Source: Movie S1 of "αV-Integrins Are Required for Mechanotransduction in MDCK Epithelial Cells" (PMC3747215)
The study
The authors use RNA interference to deplete individual integrin subunits (receptors for the extracellular matrix) in MDCK dog kidney epithelial cells, and test how the cells attach to and behave on different matrix proteins.

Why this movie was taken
It follows live cells after they are placed on collagen I. Cells were trypsinized and seeded in serum-free medium onto glass-bottom dishes coated with collagen I, then imaged by spinning disk confocal microscopy with a 25x objective at 37°C. All cells stably express vinculin fused to GFP (shown in grey); vinculin is a component of focal adhesions, the contacts between cell and matrix. Three panels, labelled left to right: Control, Itgb1-KD (β1-integrin knockdown) and ItgaV-KD (αV-integrin knockdown). Each panel has its own clock (h:min:s), and these are offset: about 11 to 82 min in the left panel, 10 to 82 min in the middle and 0 to 72 min in the right. There are 140 frames, about 30 s apart judging from the clocks. Scale bar 50 µm in each panel.

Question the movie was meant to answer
How do the shape and position of cells change over time on collagen I, and does this differ between control cells and cells depleted of either integrin subunit?

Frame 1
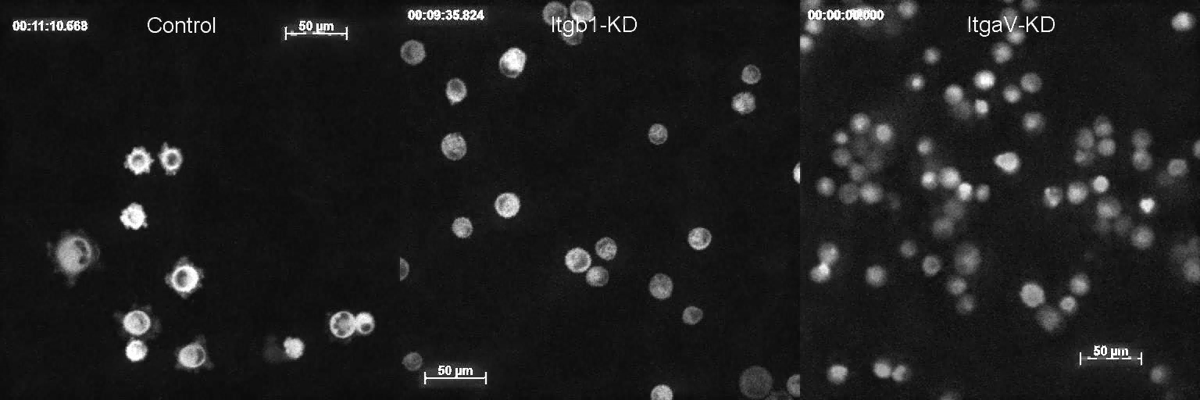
These MDCK cells have just been stripped from their old matrix by trypsin and must rebuild adhesion on collagen I. In serum-free medium little other matrix is supplied, so the coating should be the main ligand at first. Collagen is known to be bound mainly by β1 integrins, chiefly α2β1 in MDCK cells, whereas αV integrins generally recognise RGD-containing proteins such as vitronectin and fibronectin; in breast cancer cells, lowering β1 cut adhesion to collagen I but not to vitronectin (PMC4195858). Bound integrins cluster, recruit talin and vinculin, and couple to actin, which lets protrusions grip and the cell flatten. Removing each subunit tests which receptor this spreading needs.

Control cells, at about 11 min, have already begun probing the collagen: most are still compact, but short spikes and small lobes project around their margins. Itgb1-KD cells, at nearly the same age, appear as smooth, sharp-rimmed spheres. That could mean weak or delayed engagement, but such clean outlines also fit an optical section through the middle of round cells, which would miss any contacts beneath them. ItgaV-KD cells are at time zero, mostly round and blurred at differing heights, so they are probably still settling; their lack of protrusions cannot yet be compared with control. Vinculin-GFP is mostly diffuse in the cytoplasm, leaving a darker region, probably the nucleus, in many control cells, and I see no distinct focal adhesions in any panel.

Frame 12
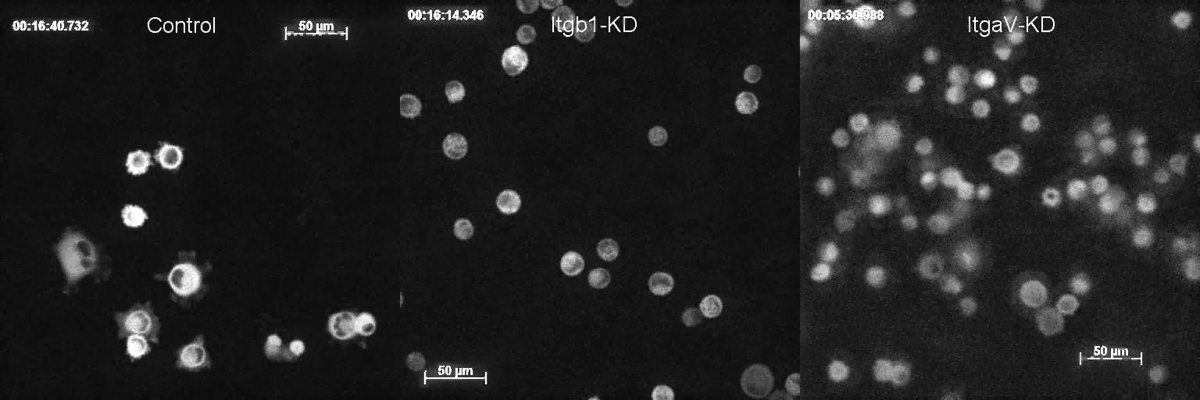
Control cells are turning early contacts with collagen into spreading. Several now push broader, thin lobes outward while their bodies stay in place, most clearly the single cell near the panel's centre, whose footprint grows by about half, and the upper cell of the touching pair; the leftmost cell is broadening too. Others remain compact and spiky, so spreading is not synchronous. Probably, ligand-bound integrins are anchoring actin-driven protrusions, although vinculin-GFP still shows no distinct focal adhesions.

Itgb1-KD cells at 16 min still show smooth outlines with no clear protrusions, which would fit impaired collagen engagement, but this panel still appears to be sectioned through the cell bodies, so spreading at the base could go unseen. Two of them drift in the same direction; one covers roughly 50 µm in about three minutes, then stops beside a neighbour. A round cell moving this fast is probably carried by flow or rolling, not crawling. Most others barely shift, so they are resting or weakly held.

ItgaV-KD cells, only 5.5 min into their clock, are mostly round, but a few show sharper rims with small projections, hinting that probing has begun without normal αV levels.

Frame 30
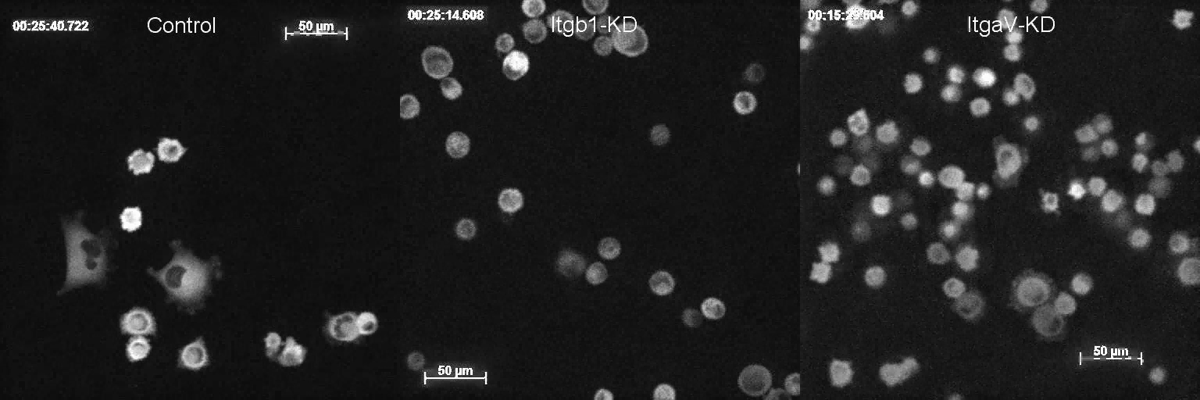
Control cells that secured enough grip on collagen have gone from probing to full flattening. The leftmost cell becomes a thin polygon by about 20 min, and its central neighbour follows by 25 min. Their dimmer, broader bodies and clear nuclear shadow fit a cell thinning out, and the concave edges between corners suggest actomyosin tension pulling against anchored tips. Commitment is not automatic: the upper cell of the touching pair has drawn in part of its fringe, and several others stay spiky.

Most Itgb1-KD cells keep round outlines at 25 min. The brightest appears to turn in place, and new round cells drift in, which fits weak attachment. One cell near the centre behaves differently: from about 21 min it loses about half its signal and widens without moving, while the neighbours touching it stay sharp. It is either rising out of the optical section or flattening beneath it, and its fixed position favours flattening.

ItgaV-KD cells have largely settled, and a focus change at 6–7.5 min sharpens the view; by 15 min many are angular or spiky and a few have ragged fringes. One cell flattens into a thin, many-cornered shape by about 8–10 min, then pulls in to a small disc by about 13 min. Early engagement and even flattening can therefore occur with reduced αV, but this hold did not last.

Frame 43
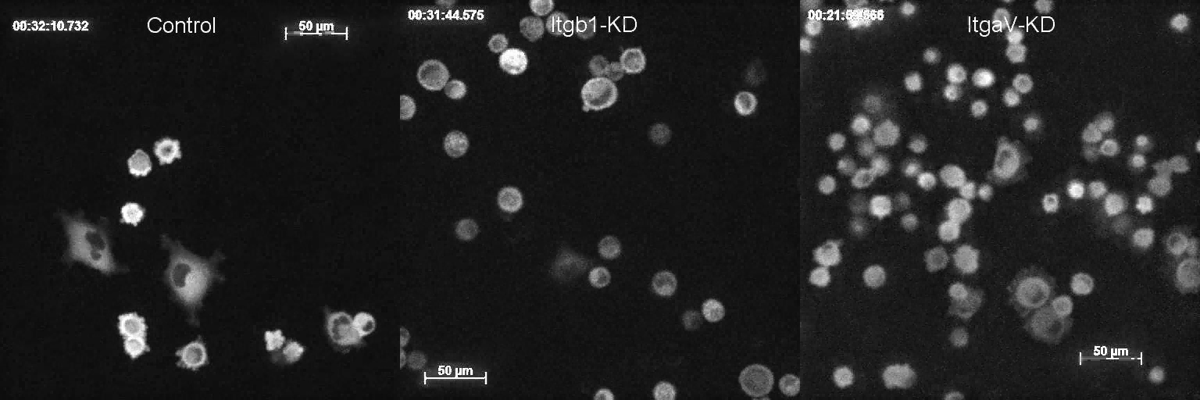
Control cells that flattened on collagen are now remodelling their grip. The leftmost cell holds its polygon until about 30 min, then pulls in its lower corners within roughly two minutes and becomes a slanted, compact shape. This fits actomyosin tension overcoming some adhesions while others hold. Its central neighbour redistributes its lobes and extends a point downward. The touching pair loses its remaining fringe and becomes one knobby, compact group, and most other control cells stay spiky, with little net spreading.

Itgb1-KD cells remain predominantly round in outline at nearly 32 min. A large one near the top travels about 50 µm, too round to be crawling and probably carried passively; small knobs on its margin resemble blebs more than anchored protrusions. The dim cell near the centre keeps fading in place and now looks broad and irregular, so it is probably flattening below the optical section. A cell near the upper right fades in place in the same way, and may be doing the same.

ItgaV-KD cells change little by 22 min: a few large ones keep ragged fringes, but most stay compact, so their early engagement has not yet become widespread flattening.

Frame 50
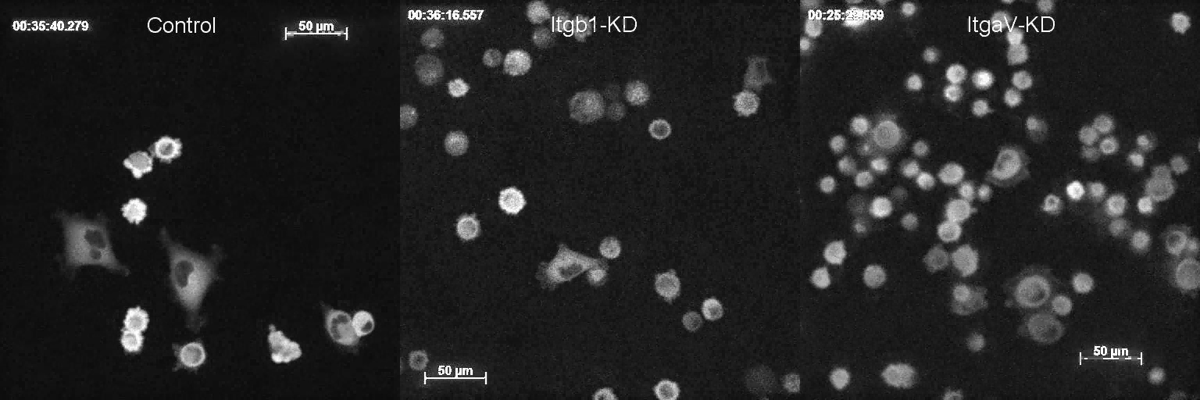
Some Itgb1-KD cells have gripped the collagen after all. A focus shift between about 33 and 35 min, coinciding with a gap in this panel's clock, brings a lower plane into view. The central cell that had been dimming in place since about 21 min is flattened, with pointed lobes and a nuclear shadow; the fading cell at upper right is broad too, and several round cells have spiky rims. These shapes appear too abruptly to have formed then, so the previous plane lay above them, and at least the central cell probably began flattening at about the age when control cells did. Residual β1 or another receptor, perhaps αV-containing, could support this adhesion, but most cells remain round.

Control cells keep remodelling: the leftmost spreads back into a four-cornered shape, while its central neighbour narrows around a downward extension. In the lower-right cluster, a knobby, bleb-like projection extends and withdraws within about two minutes, suggesting contractility without firm anchorage.

In ItgaV-KD, one upper-left cell broadens around a clearer nucleus by 25 min and a cell at the right, recently settled beside smaller neighbours, begins to widen, but most stay compact.

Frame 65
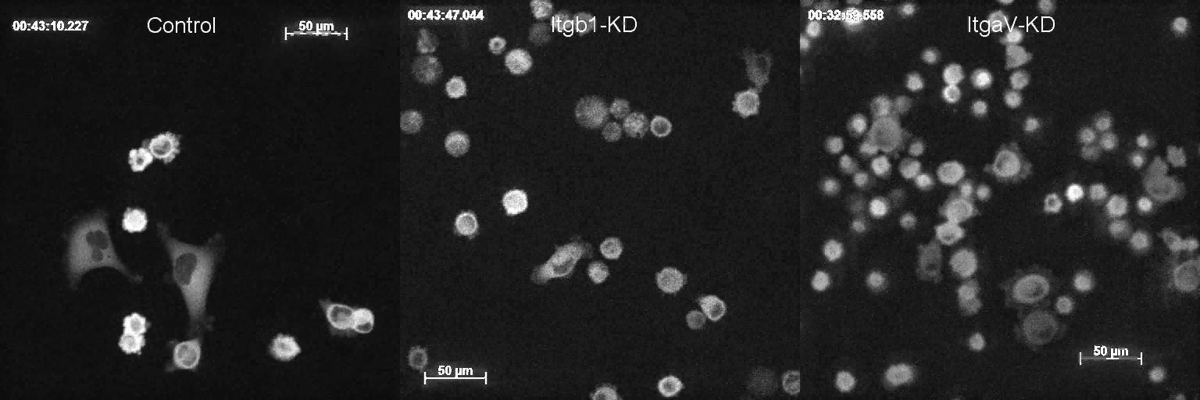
Control cells that hold the collagen are now polarising rather than simply enlarging. The central cell keeps both upper arms in place, loses its side projection and draws its lower body into a stalk ending in a small fringed lobe, becoming Y-shaped. Fixed tips with increasingly hollow edges suggest contractile tension between lasting adhesions. The leftmost cell smooths its outer margin and grows a tapered point toward this neighbour. Cells with poor grip go the other way: the knobby lower-right cell rounds up by about 41 min, the spread member of the nearby pair becomes more compact, and one small upper cell turns from spiky into a cluster of swollen knobs beside its spiky neighbour, probably by blebbing.

The central Itgb1-KD cell trims its lobes into a slanted spindle, so its attachment persists and is remodelled, while most others stay round. A few round cells drift slowly together, probably passively.

A minority of ItgaV-KD cells spread. By 33 min the upper-left cell is broader and dimmer, a cell at the right has widened into a thin, pointed shape with two nucleus-like shadows, and the small cell that flattened and then rounded early on has spread again. Collagen spreading can therefore proceed with reduced αV, but most of this crowd is still compact.

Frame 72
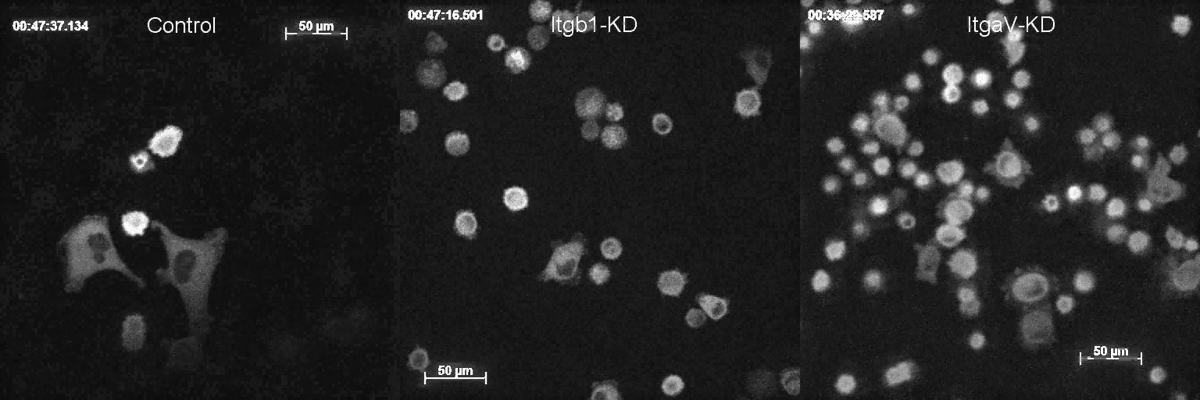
Spread control cells keep their tension-bearing anchors while testing new ones. The central cell holds both upper arms and its lower stalk, and from about 45 min it pushes a small side projection out beside the nucleus, toward the tapered point of its neighbour. The two remain separate. The clock gap before 47 min coincides with a focus change, so the sudden fading of the lower round cells is not evidence of detachment. The new plane sharpens the flat cells' edges, but distinct vinculin adhesions are still not resolved.

The central Itgb1-KD cell widens from a spindle into a several-cornered shape, showing that it can still re-extend on collagen. A lower-right cell becomes more pointed, whereas the upper cluster of round cells merely rearranges, which fits loose attachment.

In ItgaV-KD, one cell above centre sharpens into a kite and the broad cell at the right, together with the small cell joined to it, gains an upward point, but the broad upper-left cell contracts to a smooth oval. Spreading with reduced αV is therefore unsteady: some cells extend while others give up ground.

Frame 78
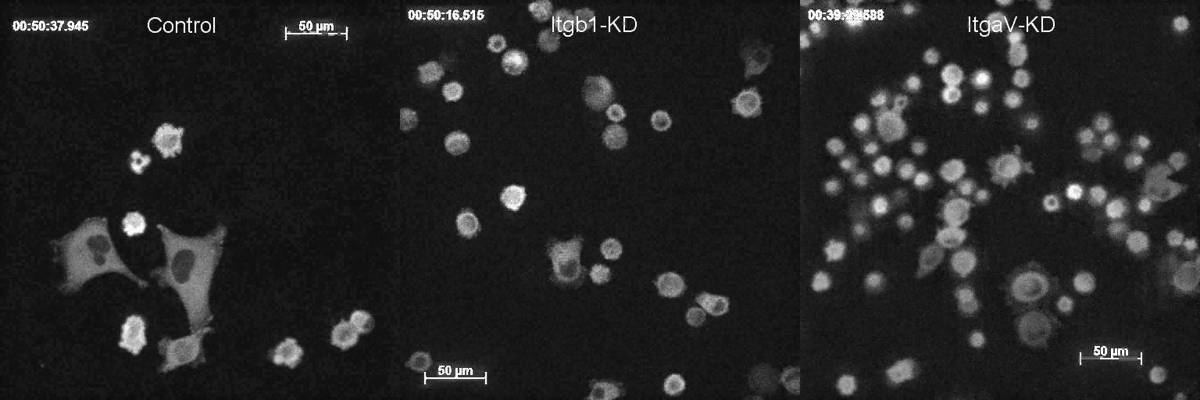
Control cells keep their grip on the collagen with little net movement. The lower cells return to focus by 48 min, confirming that they had not detached. The central cell holds its upper arms, lower stalk and small side projection, so contraction and adhesion are probably near balance. Its stalk meets a small angular cell whose pointed process overlaps the tip, so part of the stalk's fringed lobe may belong to this neighbour. That neighbour looked like a round ring with small corners before the clock gap and is a flat polygon after it, so some of its flattening was probably hidden below the earlier plane. Contact is clear, but a junction is not. The upper cell of the nearby pair changes from oval to spiky and star-like, renewing its probing without flattening.

The central Itgb1-KD cell draws in its side lobes and becomes a compact block with two upper corners, showing retraction around remaining attachments. An upper-left cell becomes angular and one at the lower edge spreads a fringed lobe, but most stay round.

In ItgaV-KD, the kite-shaped cell becomes a many-spiked star, and the small cell that had re-spread narrows into a slanted spindle, both without a break in the recording. Protrusion clearly continues with reduced αV, though here it brings little gain in spreading.

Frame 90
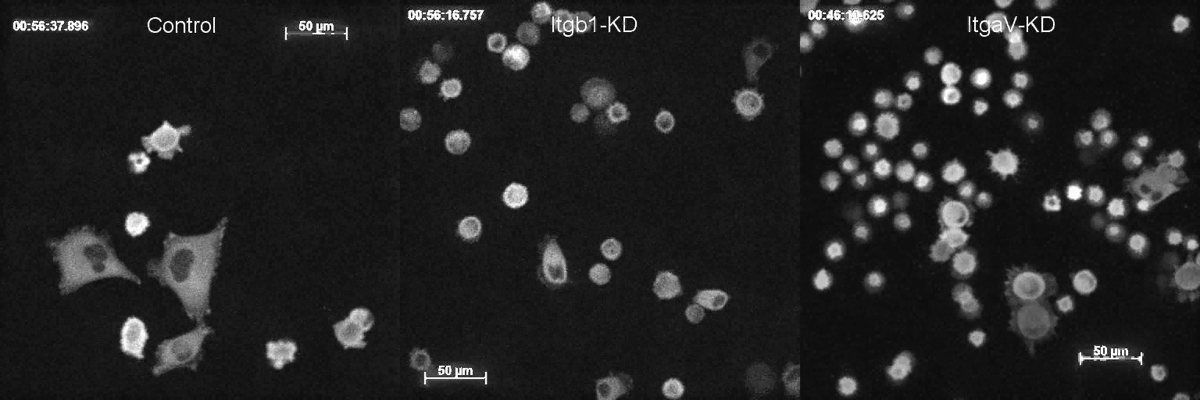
Spread control cells are redistributing tension among their holds on the collagen. The central cell withdraws its upper-left tip while its upper-right arm stays extended and its side projection persists as a ruffled lobe. Its stalk broadens, turning the Y into a fuller wedge. Small vinculin-GFP-bright points at its corners and right margin could be early adhesions, though membrane folds could look similar. The upper spiky cell starts to spread: from about 53 min its spikes widen into lobes and its footprint grows by roughly a third. In the lower-right cluster, a cell rounds by about 54 min, then becomes lobed again, so weakly spread cells keep probing.

The central Itgb1-KD cell narrows within two minutes from a block into an elongated teardrop, showing asymmetric retraction around a persistent hold. Most others remain round.

In ItgaV-KD, the many-spiked star pulls in most of its projections by 46 min. The broad, ragged-edged cell at right, spread since about 30 min, keeps its area and shows its two nuclear shadows clearly after a focus shift near 41 min. The same shift shows many neighbours as a small bright core about 7–9 µm across inside a dim halo; probably each rounded body stands on a narrow foot, which would mean that binding has not led to spreading.

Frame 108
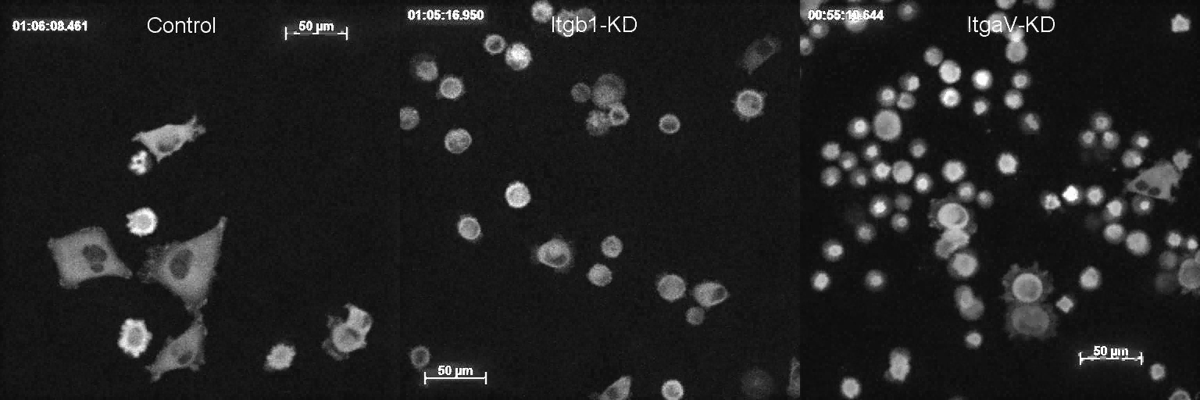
Late spreading is still possible among control cells. The upper cell, which began to widen in the last interval, keeps enlarging and lengthening to about 64 min; it thins, shows its nucleus and ends in a fringed tip, probably because some protrusions finally held. The touching pair at lower right also starts to spread, its joint footprint growing by almost half since 57 min as one cell pushes out ragged lobes and the other raises a lobe, leaving a curved notch. The left cell shortens its tapered point and squares up, while the central cell keeps its upper-right arm and extends its side lobe toward it. Their edges come close, but I see no clear junction.

The central Itgb1-KD cell pivots and shortens: its teardrop tilts by 61 min and becomes a compact, sideways oval by 62 min, with a faint fringe at one side. It probably released its end contacts while keeping others. Most neighbours remain round.

In ItgaV-KD, the ragged cell at right smooths into a tapered polygon, suggesting tension between stable anchors, while the many-spiked star has rounded up. Spreading with reduced αV thus remains uneven.

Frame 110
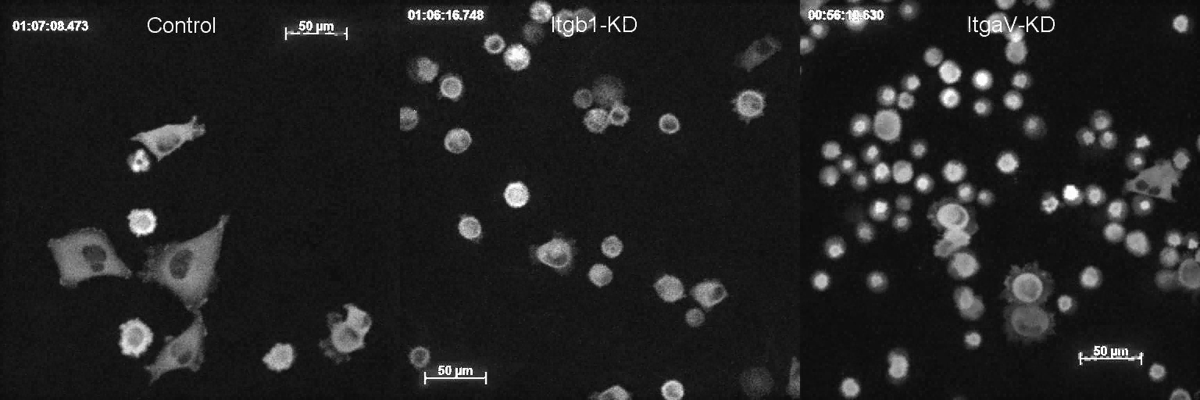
Spread control cells hold a near-steady balance between contraction and adhesion over this minute. The left and central cells keep their corners, and the elongated upper cell keeps its fringed tip, so its late spreading has lasted beyond a brief extension. The isolated round cell at lower right trades some of its knobs for a more angular outline, a small sign that weakly spread cells are still probing.

Itgb1-KD cells show the contrast between resting and gripping. In the upper cluster, a large cell fades while the round neighbour below it sharpens and shifts slightly. With nearby cells still in focus, this probably reflects loosely held cells changing height or rolling rather than spreading. The central cell, by contrast, stays put with a faint fringe now visible on both sides, so it is probably testing new contacts after shortening.

ItgaV-KD cells barely change: the tapered polygon and the ragged-rimmed cells persist, showing that existing attachments are maintained with reduced αV.

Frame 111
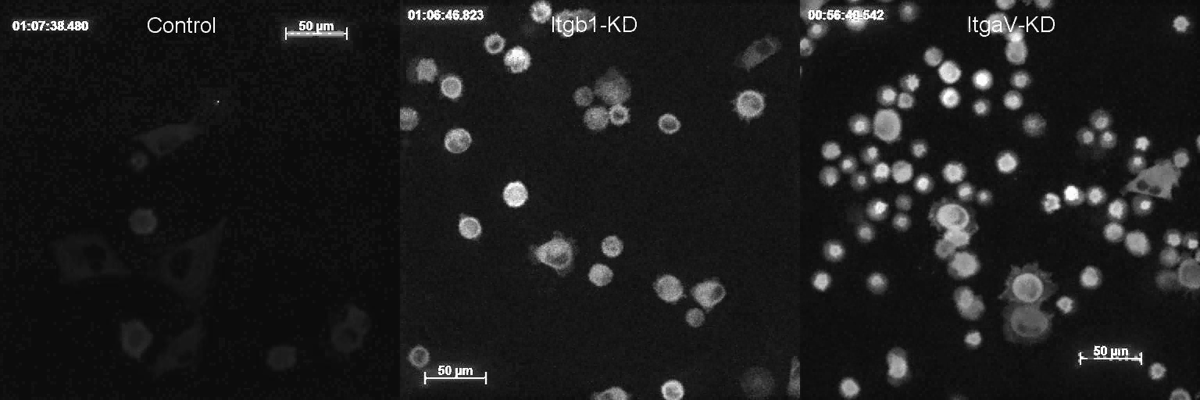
Control cells show no real biological change over these 30 s. Their vinculin-GFP signal drops across the whole panel at once, in round and flattened cells alike, while the flat cells' outlines, nuclear shadows and upper-right arm stay in place. Loss of vinculin or detachment would not strike every cell equally within one frame, so this is probably a lapse in illumination or exposure. Fine fringes are too dim to judge, but the main anchors are evidently still holding.

In the Itgb1-KD upper cluster, the large cell that had just faded becomes more distinct again, with its round neighbours almost unmoved. That reversal supports a loosely held cell shifting in height, rather than spreading or leaving. The central cell keeps its place and its fringe, so its local grip on collagen persists.

ItgaV-KD cells keep their tapered polygon and ragged rims, with only slight changes in the fringes, so established attachments remain stable with reduced αV.

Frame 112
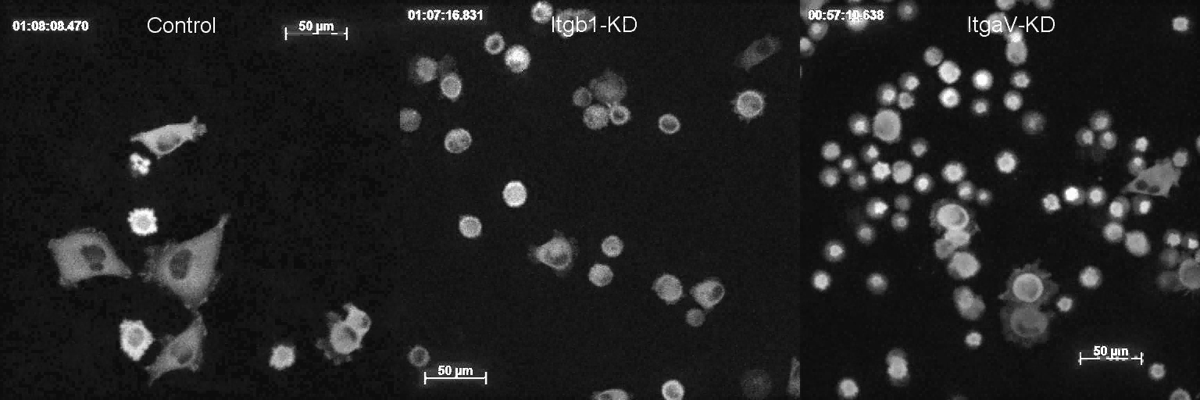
Control cells kept their grip on the collagen throughout the signal loss. Vinculin-GFP returns in every cell at once, with each cell where it was, which confirms that the drop was a lapse in imaging rather than loss of vinculin or detachment.

The restored signal shows how differently these neighbours are engaged. The left cell holds sharp corners joined by a hollow lower edge, and the central cell keeps its upper-right arm, so both probably still pull against lasting anchors. The central cell's ragged side lobe faces its neighbour's tapered tip across a narrow gap, so no junction has formed there. Its base meets the lower cell only at a thin point. The nearby round cells carry scalloped rims, and the smallest is a cluster of knobs, probably blebs; these cells are active at their surface without flattening.

Itgb1-KD and ItgaV-KD cells are essentially unchanged: the central Itgb1-KD cell and the ragged-rimmed ItgaV-KD cells stay in place, so their existing attachments are holding.

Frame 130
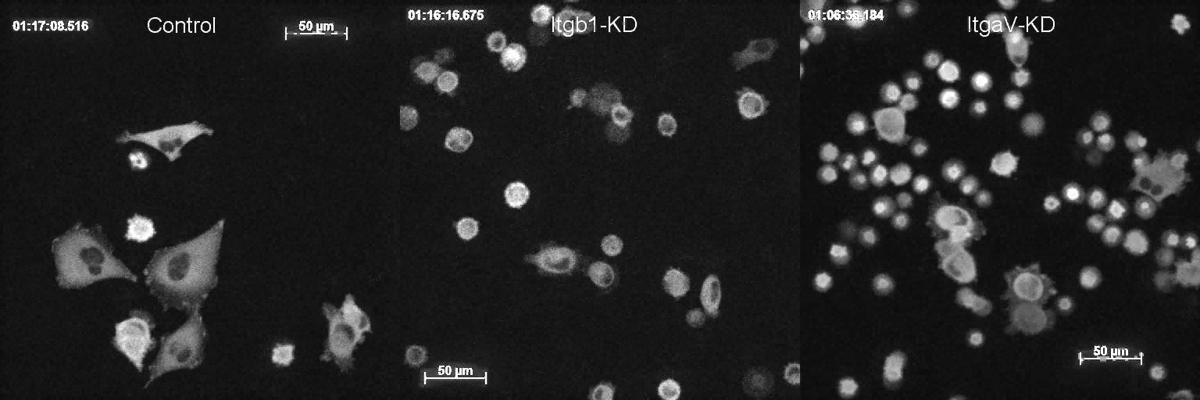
Control cells are now converting anchored tips into broad spreading edges. Between about 68 and 74 min the central cell fills the space between its side lobe and base with a thin, scalloped fan, while its opposite arm draws into a sharper point, probably as contraction concentrates there. Small vinculin-GFP-bright spots along the fan could be young adhesions, though folds remain possible. The lower-right pair keeps flattening: its joint footprint, near 850 µm² at 50 min, passes 1,700 µm², with fringed lobes at several corners. The upper cell lengthens and gains a downward point from about 71 min. The compact group below the left cell, probably the old touching pair piled together, shows two overlapping bodies and extends a faint skirt from about 74 min, suggesting that it is starting to flatten.

The central Itgb1-KD cell re-extends, becoming a teardrop and then a spindle by 76 min; its earlier shortening was therefore reversible. A lower-right cell smooths into a narrow oval, while most others stay round.

In ItgaV-KD, the polygon with two nuclear shadows loses its taper and becomes broad and many-lobed by 66 min. Its anchors were remodelled rather than fixed, so protrusion can still dominate in an individual cell with reduced αV.

